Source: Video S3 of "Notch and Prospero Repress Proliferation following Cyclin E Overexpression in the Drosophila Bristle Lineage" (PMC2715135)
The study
Each small mechanosensory bristle on the fly normally comes from one precursor cell and ends up with four cells: two outer (socket, shaft) and two inner (neuron, sheath). The authors overexpress the G1 cyclin, cyclin E (CycE), in this lineage and test how its cells respond when Notch signalling or the transcription factor Prospero (Pros) is altered.

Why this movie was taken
It follows sensory organ cells in a living pupa that overexpresses CycE under the neuralized-GAL4 driver and is heterozygous for the pros17 mutation. The same driver expresses histone H2B::YFP, which labels DNA and so shows the nuclei of the lineage cells; here signal appears dark on a pale background. Single panel, dorsal view of the thorax. Frames in the paper's live imaging were 3 or 4 min apart; which applies here is not stated (4 min is likely). No clock or scale is given. Any arrows or asterisk are marks added by the authors.

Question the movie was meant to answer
How do the cells of the bristle lineage behave over time when CycE is overexpressed and the dose of pros is reduced?

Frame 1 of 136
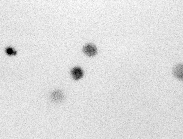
The bristle lineage is at rest in this frame: H2B::YFP marks a few separate nuclei on the pupal thorax, and most look interphase, round with diffuse, slightly mottled chromatin. Three lie in a loose line, and a fourth is cut off by the field edge. Their different signal strengths probably reflect depth and driver level as much as cell identity. The exception is a small, very dense body with a fragment beside it, so its chromatin is condensed. It could be a dying cell's pyknotic nucleus or a mitotic figure, and one frame cannot decide.

From other work, the precursor pI divides asymmetrically into pIIa and pIIb. pIIa makes socket and shaft. pIIb makes a glial cell, which dies in the notum, and pIIIb, which makes neuron and sheath. Notch signalling separates sister fates, Pros acts on the inner (pIIb) branch, and the terminal cells then leave the cycle. CycE with Cdk2 drives G1 cells into S phase, so forced CycE tests how firmly that exit is held. Halving pros asks whether Pros helps hold it.

I cannot yet say whether the three aligned nuclei are one cluster or separate precursors, nor their stage. Their divisions should tell us.

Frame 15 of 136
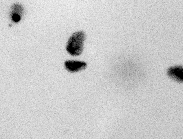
The two central nuclei now look like one sensory organ's cells rather than separate precursors: they draw together early, stay apposed, then change shape against each other. Both enlarge and their H2B::YFP strengthens. S phase under forced CycE could contribute, but the nucleus at the field edge also strengthens, so reporter build-up or a focus change may explain much of it. Neither nucleus visibly divides. The lower is dense and flattened by the end, while the upper has become elongated with a dense region at one end. That could be early condensation, or another nucleus overlapping in depth.

The very dense body stays compact throughout, about an hour at 4-min spacing, which is too long for an ordinary mitosis here and favours pyknotic, dying chromatin. It moves, latterly close to a paler nucleus, possibly a phagocytic hemocyte.

The earlier line of three was probably not one cluster: the faintest leaves its place by frame 3, and other pale nuclei come and go, probably migratory cells.

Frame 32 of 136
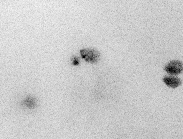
A cell of a second sensory organ has now divided: the nucleus at the field edge condenses, splits within about three frames into two compact chromatin masses, and its daughters re-form apposed nuclei that swell and decondense. This may be a pI dividing into pIIa and pIIb, which would make it a younger organ than the central pair, though its stage is unproven.

In the central pair, the smaller nucleus enters mitosis. Its chromatin resolves into a ring of dense clumps at frame 26, resembling prometaphase chromosomes. At frame 27 it forms two touching dense masses, probably beginning to separate, and then only a much smaller, paler nucleus is clear. If this is pIIb, which in other work divides before pIIa and along the apical-basal axis, the second daughter could lie out of focus below. Apoptotic fragmentation is less likely, because the chromatin passes through an ordered mitotic sequence, but a second daughter is not yet seen.

Its larger neighbour stays in interphase. Its dense patch persists facing the sister, so it is more likely clustered heterochromatin than early condensation, as I suggested earlier. The pyknotic body disappears, cleared or out of view.

Neither mitosis is yet demonstrably extra.

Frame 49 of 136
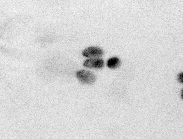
The large central nucleus completes mitosis. By frame 35 its chromatin has condensed into coarse, dense clumps, and by frame 38 it has split into two compact masses, about 12 min at 4-min spacing. These then decondense and elongate into the upper two, closely apposed nuclei. This cell is probably pIIa, making its daughters the presumptive socket and shaft cells.

The smaller neighbour's earlier division is now better supported, and apoptosis less likely. Two other nuclei are present before the large one splits, one broad and diffuse, the other small and dense. They are probably pIIb's daughters, pIIIb and the glial cell, the second having perhaps been out of focus. The small nucleus stays compact, as a glial nucleus might, though fates are unmarked.

The large nucleus's dense patch, which I favoured as heterochromatin, may have been early condensation by frame 32.

Four nuclei in this order match the normal lineage. An extra cycle would need these presumptive pIIa daughters to divide again.

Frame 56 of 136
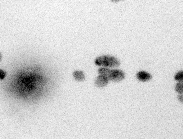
The presumptive pIIIb cell has now divided, bringing this organ to the five nuclei its normal lineage predicts. Its broad nucleus condenses into separate clumps by frame 51. Two small, compact chromatin masses replace it by frame 53, roughly 8 min later at 4-min spacing, then decondense. These are probably the future neuron and sheath cells: one abuts the outer pair, while the other lies apart. The dense, presumptive glial nucleus also moves away from the cluster, as migrating glia do in this lineage, though it could be a dying cell.

Both cells of the neighbouring organ divide, almost together. The first condenses by frame 50 and has split into two compact masses by frame 52. The second is already condensed by then, resembles a metaphase plate at frame 53 and has two dense daughters at frame 54. This fits pIIb followed closely by pIIa, supporting the earlier pI reading.

The lower presumptive outer nucleus looks lobed by frame 56 because the nearer pIIIb daughter has slid against and partly behind it. No division is yet extra.

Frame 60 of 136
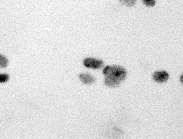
The lineage cells rearrange over this interval, probably about 16 min, and none visibly divides. The organ still holds the five nuclei of the normal lineage: two elongated presumptive outer nuclei, two paler inner ones and the detached glial nucleus. The upper outer nucleus slides over until it lies beside the pale inner nucleus that had been separate. The lower outer nucleus overlaps the other inner nucleus, so the two look like one lobed body; its outline shifts between frames without condensing, which fits overlap and not mitosis. This probably reflects cells shifting position as the organ assembles, though tissue movement contributes.

The presumptive glial nucleus ends farther from the cluster, rounder and with mottled chromatin. It is not yet pyknotic, so it may still be a living, migrating cell, although texture at this resolution depends on focus and cannot show that it will survive.

The huge diffuse body that vanishes by frame 58 is too large and transient to be a lineage nucleus.

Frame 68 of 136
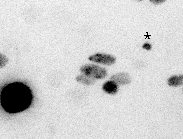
The presumptive glial cell is probably dying by apoptosis, as glia of this lineage do in the notum shortly after birth (PMC2574411). The authors' asterisk follows it: its mottled nucleus becomes irregular and condensed, then shrinks to a smooth, dense bead by about frame 65, roughly 20 min at 4-min spacing. No daughters separate, so this is pyknosis rather than mitosis. The small marked body then lies elsewhere, probably a fragment carried by a phagocyte, though continuity rests on the authors' tracking.

The other cells spread apart and resolve cleanly into four nuclei: two elongated, strongly labelled, probably socket and shaft, and two paler, probably deeper neuron and sheath. None divides, so no extra cycle is visible yet.

The intensely labelled bodies that shift between frames are probably hemocytes or their engulfed debris. The dense one now touching a pale nucleus may be one too, not a condensing lineage nucleus.

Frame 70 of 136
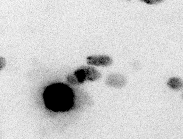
The bristle cells stay in interphase over these roughly 8 min, while mobile cells, probably hemocytes, pass among them. The dense body that touched the pale presumptive inner nucleus leaves it by frame 70, and that nucleus is intact, oval and diffuse. This supports my view that the body was a visitor and not a condensing lineage nucleus. A similar dense mass then overlies one presumptive outer nucleus and the inner nucleus beside it. It is probably the same visitor, though condensation of one of these nuclei cannot be excluded until the mass moves away or daughters appear.

The huge saturated body advances nearly its own diameter per frame, far faster than the anchored organ cells. It is probably a phagocyte or fat body cell, bright from autofluorescence or engulfed material.

The marked glial remnant has left its place by frame 69. A small dense body farther away in that frame may be it, and is also gone by frame 70, as expected if the debris is being carried off. Four organ nuclei remain, with no extra division.

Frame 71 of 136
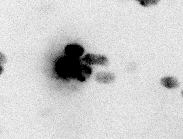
The mobile cells, probably phagocytic hemocytes, now sit directly over the bristle organ. In one interval, probably about 4 min, the huge saturated body moves roughly its own diameter onto the cluster, and a second dense, rounded body appears against it. The organ's visible nuclei shift only slightly, and the nuclei of neighbouring organs shift the same way, so that is mostly tissue drift. This supports the view that these bodies are not part of the lineage. They may have been drawn by the glial corpse, but no engulfment is visible.

The upper presumptive outer nucleus is still elongated, and the paler inner nucleus beside the cluster remains diffuse, so neither is dividing. The other outer nucleus is partly covered and now shows dense patches at its edge. These are probably the overlapping visitor or its fragments, though early condensation remains possible. The second inner nucleus is hidden. No extra division can be scored until the visitors leave.

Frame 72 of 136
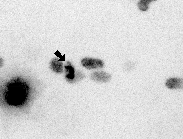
One of the organ's cells may now be entering an extra division. The visitors have largely cleared, with the huge saturated body more than two of its own diameters away. This exposes a nucleus, marked by the authors' arrow, whose H2B::YFP is concentrated in a dense, curved bar within a paler surround. That resembles chromosomes gathering toward a metaphase plate, with unbound histone around them. It is probably the partly covered presumptive outer cell, so the dense patches I attributed to a visitor in frame 71 may have been early condensation. If so, forced CycE with halved Pros has let a cell that should be terminal cycle again. Debris lying over the nucleus or apoptotic condensation remains possible until daughters separate.

A pale nucleus partly behind the bar is probably the hidden inner cell. The other outer and inner nuclei stay in interphase. A rounded, mottled nucleus beside the marked one makes five; it could be a visitor or an extra lineage cell, since its origin was hidden.

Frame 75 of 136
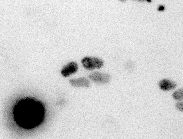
The marked presumptive outer cell probably completes an extra division. Its H2B::YFP gathers into an irregular dense mass in frame 73. By frame 74 two compact chromatin masses lie either side of that site, with no nucleus between them, as expected of anaphase or telophase sisters. The authors' arrow points there. A terminal cell would thus have gone through S phase and mitosis again, consistent with forced CycE overriding its G1 arrest.

The sisters then seem to fall back together. Frame 75 shows one mottled, elongated nucleus lying along the same axis between the two former positions. Its total H2B::YFP is about that of the other, undivided outer nucleus (roughly 95%), which favours two overlapping sisters over one sister with the other lost from focus. Two nuclei that later part would settle this.

The other outer nucleus and both pale inner nuclei stay in interphase, so the response is not synchronous. The rounded, mottled nucleus leaves its place by frame 73 and is absent by frame 75, favouring a mobile visitor over a lineage cell.

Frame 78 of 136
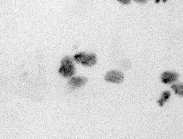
The neighbouring organ has a cell entering mitosis. In frame 77 its chromatin forms a ring of coarse clumps, as in prometaphase, and by frame 78, probably 4 min later, it is a narrow dense bar, resembling a metaphase plate seen edge-on. This is probably pIIIb: the timing, about 25 frames after this organ's earlier divisions, matches the central organ, so this is likely a normal division, not an extra one.

In the central organ, the elongated nucleus at the extra-division site lengthens in frame 76 and then shows two unequal, overlapping lobes. It has stayed in the same place beside the other outer nucleus since frame 75, and its summed H2B::YFP still matches about one undivided outer nucleus, so the lobes are probably the decondensing sisters. Deformation of a single nucleus remains possible until they separate.

One pale inner nucleus moves away from the cluster and rounds up, still diffuse. Cell movement would explain this, but cells also round up before mitosis. The huge body fades from view, as a mobile visitor would.

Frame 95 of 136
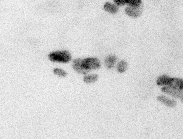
Both presumptive inner cells now divide again, so in this background neuron and sheath candidates pass their normal exit. The detached pale nucleus condenses into a plate at frame 80 and by frame 81 is two compact, separated chromatin masses, which decondense and persist as a pair of small nuclei. The other pale nucleus rounds up, crosses beneath the large nuclei, condenses by frame 88 and gives two touching dense masses at frame 89, about 32 min after the first at 4-min spacing. The authors' arrows mark both divisions.

The outer-cell division is now well supported. Its two lobes part from frame 79 into separate large nuclei, each with roughly half the H2B::YFP of the undivided outer nucleus. The organ therefore has seven nuclei: one undivided outer cell, two outer daughters and four inner daughters.

The neighbouring organ does the same. Its pIIIb finishes dividing at frame 79, then a larger nucleus beside its bright outer one condenses by frames 80–81 and splits at frame 82 into two daughters that persist. Its size and signal suggest a presumptive outer cell, so this is probably another extra division.

In both organs the outer cell goes first, so response time may depend on cell type. These divisions alone cannot say whether CycE or reduced Pros is responsible.

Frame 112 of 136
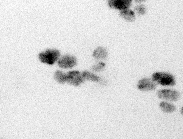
The central organ's cells have paused in interphase and are rearranging: seven nuclei persist across these 17 frames (about 68 min at 4-min spacing), and none visibly divides. The overlapping large nuclei separate cleanly, giving three large, presumptive outer nuclei and four smaller, presumptive inner ones. This is what one extra outer and two extra inner divisions predict from four terminal cells. The strongly labelled nucleus holds about 1.7 times the H2B::YFP of either other large nucleus, as expected if it alone has not divided.

The extra daughters survive this interval without obvious pyknosis. One inner nucleus is drawn into a tapering shape by frame 112, probably squeezed as its cell moves between neighbours, although early differentiation or overlap is possible.

The neighbouring organ shows the same arrangement at a younger stage: one strongly labelled large nucleus, two paler large ones and an inner nucleus below. At the field edge a further nucleus is strongly condensed at frames 105–106, and a small compact nucleus lies there at frame 107. This may be one of its inner cells dividing, at the same delay after pIIIb as in the central organ, but most of it is outside the field. In the partly cropped organ, a narrow dense nucleus is followed by a compact, then paler one, possibly another mitosis, but no sister can be confirmed.

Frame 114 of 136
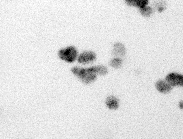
The bristle cells stay in interphase over these two intervals, probably about 8 min, and the organ keeps its seven nuclei, so neither its original cells nor its extra daughters visibly divide or die. The tapered inner nucleus recoils. By frame 113 it has shortened and lies partly over the adjacent large nucleus, where a dense cap appears, and by frame 114 it is blunt and rounded and the cap has weakened. This supports squeezing between neighbours and argues against early differentiation, and the cap is better explained by overlapping H2B::YFP than by condensation. The detached inner pair remains together, another sign that these daughters survive.

A round, mottled body emerges faintly near the cluster in frame 113 and is distinct by frame 114. If it is the same body, it moves more than its own diameter beyond the shared tissue shift, so it is probably a mobile hemocyte rather than an eighth lineage cell. The neighbouring organ loses two nuclei only because the tissue shift carries them past the field edge.

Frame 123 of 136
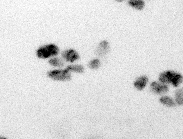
The central organ's cells stay in interphase and keep resolving from one another. All seven nuclei persist over probably about 36 min, so neither further division nor death is visible. The once-tapered inner nucleus pulls away from the large nucleus it overlapped and settles between the large nuclei, while that large nucleus flattens. Mutual deformation as the cells pack probably explains both. The detached inner pair also survives.

The strongly labelled outer nucleus lengthens, and by frame 123 its chromatin, like its large neighbour's, looks coarser. A large nucleus in the neighbouring organ does too, so sharper focus is likely, though early condensation remains possible. Only separating daughters would show another cycle.

The mottled body is gone within one frame, as expected of a mobile hemocyte. Tissue drift brings more of the neighbouring organ into view, including a pale fifth nucleus at the field edge. With one strong outer nucleus, two outer daughters and one inner nucleus already visible, the fifth is probably its other inner cell or a daughter of it. Five is one more than the four surviving cells of a normal organ, as that organ's extra outer division predicts.

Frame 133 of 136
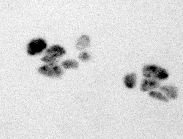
The central organ's cells remain in interphase: all seven nuclei persist for probably another 40 min, with no daughters separating and none becoming pyknotic. The coarse chromatin I flagged at frame 123 therefore did not lead to mitosis in either large nucleus and was probably focus or interphase heterochromatin. The dense patch at one end of the lower large nucleus, clear through frame 131, fits heterochromatin too.

The strongly labelled outer nucleus becomes rounder and almost uniformly dense by frames 130–133, without splitting. Its total H2B::YFP is now at least 1.5 times what it was at frame 93, while the detached inner nuclei hardly change and an outer daughter gains only about 10–15%. General reporter build-up or focus is therefore unlikely to be the whole cause. Extra DNA is a good candidate, because microchaete socket and shaft cells endoreplicate two to three times after their birth (PMC3368872), although stronger driver activity in this one cell is possible.

The small inner nuclei mainly shift and reshape as they pack, and the detached pair survives. Tissue drift brings the neighbouring organ's fifth nucleus fully into view, and it stays with its group, as an organ cell would. The large nucleus there looks bipartite, so a lobed shape or overlap must be considered.

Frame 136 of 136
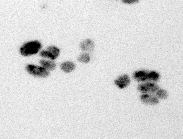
The central organ's cells end the movie in interphase, probably 12 min later, still as seven nuclei. The strongly labelled outer nucleus lengthens but does not split, so its density did not herald mitosis. The small inner nucleus wedged between the large ones comes away from the upper and settles against the lower, its neighbour rounds up, and the detached pair survives: packing, not cycling.

In the neighbouring organ, the bipartite nucleus shows two dense lobes joined at a waist. It is no bigger than that single nucleus was about 90 min earlier, so a deformed nucleus is likelier than two, though a division just under way cannot be excluded. That organ ends with at least five nuclei.

CycE in this background thus permits limited, asynchronous extra division: one outer and both inner cells in the central organ, at least one outer cell in its neighbour, then roughly 3 h without another in the central organ. Reduced Pros is not needed for all of this, because in the authors' movie of CycE with normal Pros outer-like and inner-like cells also divide again. There, no organ I could follow divided more than one inner cell, so the second inner division is where halved Pros may matter. In embryonic neural lineages Pros helps shut off cyclin E in newborn neurons (PMC9359583), but whether it acts so here is a guess.

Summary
A bristle precursor divides in a fixed order into outer and inner cells, which then normally exit the cycle. H2B::YFP reports chromatin condensation and separation; times assume 4-min frames (about 9 h in total).

The central organ first followed a near-normal lineage. A presumptive pIIb divided at about 1.7 h (frames 26–27), pIIa at 2.5 h (frame 38) and pIIIb at 3.5 h (frame 53). The presumptive glial cell condensed and shrank between about 4 and 4.3 h (frames 60–65), probably by apoptosis, leaving four cells.

Three of these then re-entered mitosis, one at a time: a presumptive outer cell at about 4.8 h (frames 72–74), and two presumptive inner cells at about 5.3 and 5.9 h (frames 81 and 89). Seven nuclei then persisted for roughly 3 h, packing against each other without visible division or death. A younger neighbouring organ repeated the start of this sequence: pIIIb divided at frames 77–79, then a presumptive outer cell divided again at frames 80–82, giving at least five nuclei. This suggests that forced CycE reopened the cycle briefly and did not cause continuous proliferation.

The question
With CycE overexpressed and one *pros* copy mutant, the lineage completes its usual divisions, then terminal cells divide again, taking the central organ from four nuclei to seven. Both inner-cell divisions are clear. The outer-cell division was partly obscured by mobile bodies, but its daughters separate from frame 79 and each holds about half the H2B::YFP of the undivided outer nucleus.

The authors' companion movies help to separate the causes. With CycE and normal Pros, each of three organs I could follow divided one large, outer-like cell again, and two of them also one small, inner-like cell. So CycE alone is enough for extra outer and some inner divisions. What differs here is that both inner cells of one organ divide. Halved Pros may therefore release an inner cell that otherwise resists CycE. This is an inference from very few organs, and the CycE-only movie could have ended before a second inner division. The wild-type movie shows four nuclei and no extra division, but stops about 20 frames after pIIIb divides. Cell identities come from order, size and position, without fate markers.

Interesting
1. Response depends on cell type and apparently stops after one round. The outer cell goes first in both organs here, and one outer cell per organ never divides. Cells may differ in Notch activity, Cdk inhibitor (Dacapo) or mitotic cyclin levels, or the driver's effect may wane. I am fairly sure of the stagger, less of the limit, since filming stops. Longer imaging with a FUCCI reporter, and *dacapo* reduction, would test this.

2. The outer nucleus that does not divide gains at least 1.5-fold in total H2B::YFP (frames 93–136), while its outer neighbours gain far less. It may endoreplicate, as microchaete socket and shaft cells do (PMC3368872), so CycE could be followed by polyploidy in one cell and mitosis in its sister. An undivided outer-like nucleus also brightens with CycE alone. Confidence is moderate, because histone label is not a direct measure of DNA. DAPI quantification and EdU labelling with Su(H) (socket) and Pros (sheath) staining would test it.

3. The presumptive glial cell still dies, while the extra daughters survive to the end. A small dense body also leaves the organ in the wild-type and CycE-only movies, so glial death seems insensitive to CycE and to half the dose of Pros. Repo staining, a caspase sensor and p35 expression would test this; a hemocyte marker would show whether the mobile bodies clear the corpse.

